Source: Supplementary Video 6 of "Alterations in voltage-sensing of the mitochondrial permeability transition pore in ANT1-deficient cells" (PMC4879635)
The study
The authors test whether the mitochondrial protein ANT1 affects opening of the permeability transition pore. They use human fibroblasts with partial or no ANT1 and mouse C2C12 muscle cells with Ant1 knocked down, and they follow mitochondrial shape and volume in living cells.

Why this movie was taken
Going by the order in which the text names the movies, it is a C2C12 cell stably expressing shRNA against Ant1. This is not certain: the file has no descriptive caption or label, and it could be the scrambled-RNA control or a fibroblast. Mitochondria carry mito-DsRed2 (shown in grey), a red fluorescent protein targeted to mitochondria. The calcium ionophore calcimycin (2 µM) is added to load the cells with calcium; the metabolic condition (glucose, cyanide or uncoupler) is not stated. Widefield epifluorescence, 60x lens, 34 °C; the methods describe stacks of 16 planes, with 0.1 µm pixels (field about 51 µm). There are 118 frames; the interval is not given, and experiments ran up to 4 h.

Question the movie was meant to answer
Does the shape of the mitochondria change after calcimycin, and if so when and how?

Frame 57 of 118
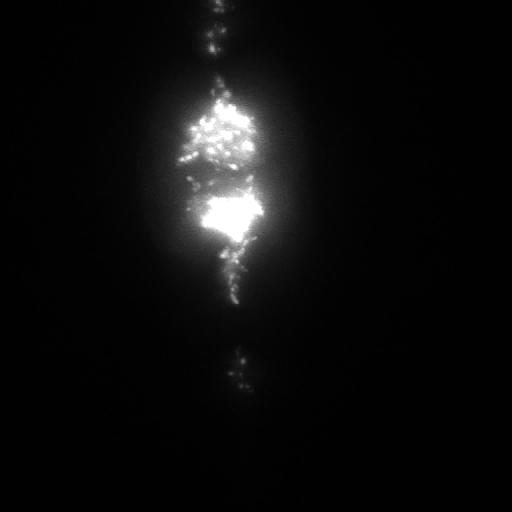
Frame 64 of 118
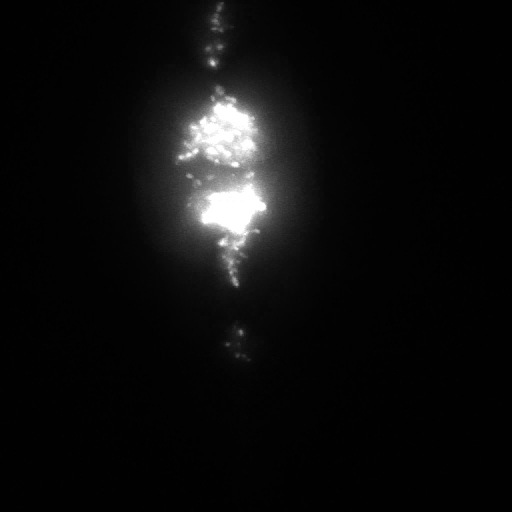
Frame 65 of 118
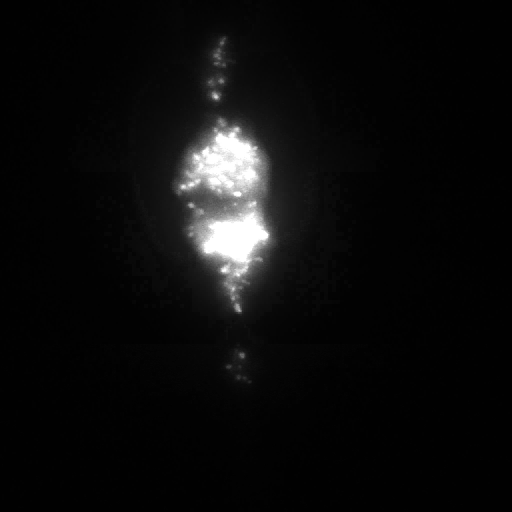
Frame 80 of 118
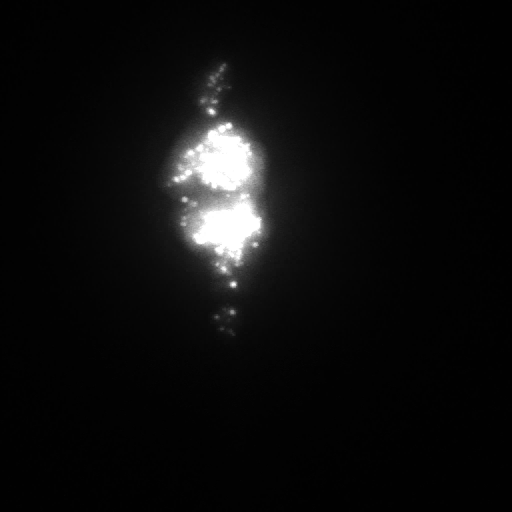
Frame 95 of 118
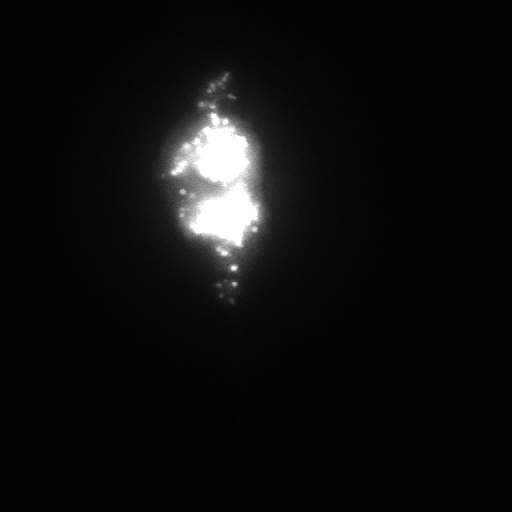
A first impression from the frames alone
Separated mitochondria round within one short window, just after the recording discontinuity. Seen: the side rod is long in frames 64-67, shorter at 71 and a sphere by 74. The process-tip rod rounds over the same frames. The apex bodies look oblong at 65-67 and become distinct round beads by about 74-81, so rounding may be wider than the two rods in the notes. The sites lie on opposite sides of the cell, which argues against independent tilting. Frame 65 also brings repositioning, refocusing and a probable pause, and contraction slows from about then. Inference: a cell-wide trigger may have acted near this moment. It could be calcium crossing a threshold or, if the pause was a solution change, calcimycin or another reagent being added. In the latter case the earlier contraction (frames 42-64) would not be a response to that reagent. Known: calcium overload can round mitochondria by fission, swelling or a shape transition without volume gain.

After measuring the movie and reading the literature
Two mitochondria round up during gradual cell contraction
In one contracting calcium-overloaded muscle-line cell, two of eight separately tracked mitochondrial bodies shortened from rods to beads over about ten frames, while the others did not clearly share that timing, so the frames do not show a cell-wide trigger at the jump in the recording.

The tests that would settle cause are missing: this file has no time stamps, addition log, z-stacks or calcium signal. What can be checked is whether scattered mitochondria in one contracting cell round together just after a jump in the recording.

Two of eight usable bodies do. The rod at the process tip shortens from 10.4 to 5.7 pixels between frames 64 and 74, its aspect ratio falling from 2.2 to 1.1, and it stays round to frame 90. Its width hardly changes and its aperture signal is level from 64 to 84. The side rod goes from 2.2 to 1.2 between 66 and 74, but its onset cannot be dated. End-on tilting would also conserve signal and is not excluded.

The other six do not clearly share the window. The lower satellite was mostly round by frames 61-64; the left satellite became rounder only near the end, by about 82. The upper satellite did not change; a left bridging body changed mainly between 46 and 56; a right one was still a rod at 68 and then merged; the apex bodies separate into beads only around 82-86. Merging weakens the last two.

Some measurements favour the first reader. Contraction was fastest, 6.2 pixels per frame, just before the jump and slowed to 4.3 after it, and the largest step in my shape metric falls at frame 65, although that is also a refocus and a similar bump occurs at the refocus at 33. Against a trigger, contraction had been under way since at least frame 42. The distance across the jump was 259 pixels against 262 predicted, about half a frame extra; that argues against a long pause unless contraction stopped during it. The image shifts 29.5 pixels with a change of brightness and focus. A stage and focus correction is the simplest reading, by inference.

The supplement names two C2C12 calcimycin movies, both with glucose. Figures 5 and 6 match files s8 and s6, so numbering does not follow the legends and this cell's genotype cannot be assigned.

Rounding is the paper's own readout and appears by eye in five of five other movies; the metric steps clearly in four. It is known with another ionophore in fibroblasts (PMC6798875), and ionophore effects need not mean pore opening (PMC5487341). What is left is staggered timing in one saturated cell, with a milder parallel in file s6: too little for a new claim.

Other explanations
1. Cell-wide trigger or addition near frame 65 (about 13%). For: 2 of 8 bodies round just after it, the left satellite a little later, and the contraction rate peaks there. Against: contraction began at least 20 frames earlier; the distance gap equals about half a frame, though a pause in which contraction stopped would leave no gap; the bottom satellite was already round and the left bridging body changed mainly at 46-56. Imaging without superfusion does not exclude pipetting.
2. End-on tilting or folding (about 10%). For: constant signal is equally expected under tilting in a projection; the tip body looked dot-like at 34 (1.19) and then reached 2.04 at 50, possibly by turning or joining a neighbour. Against: both rods stay round (tip to 90). Not excluded without z-stacks.
3. Refocus or display artefact as the whole explanation (about 5%). For: metric bumps at both refocus points. Against: shortening continues over 65-74.
4. Passive compression by retraction: not separable; could contribute (remaining few per cent alone).

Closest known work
PMC4879635 (source, opened): same preparation, same rounding; gives whole-cell onset only. PMC6798875 (nearest other paper, opened): ionomycin lowers mitochondrial aspect ratio within 20 min in human fibroblasts, and it describes calcium-induced, Miro1-mediated, Drp1/Fis1-independent shape transition; differs in cell type, ionophore and time scale. PMC5487341 (opened): A23187 and ionomycin neither opened the pore nor altered cell shape in adult cardiomyocytes, a caution about cause. PMC13192729 and PMC1831770: abstract openings only. Left as new: only the staggered timing among eight bodies in one cell, which is weak. Searches: checks.

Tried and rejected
First tracker merged the rods with the dense cluster; replaced by top-hat and difference-of-Gaussians. Second side rod and left spur: no usable track. Left satellite before about 66: unusable. In a check the bottom-satellite track jumped objects and the right bridging and apex tracks merged with neighbours; a check values are used for the bottom satellite. The shape metric is confounded in the main movie by clipping (1.0-1.7% of all pixels from about frame 65) and refocus, and missed a sustained step in s8, so absence of a step is weak evidence. A check crashed after two tracks and was repeated as a check. The tool limit was reached, so no further test could be run after review.

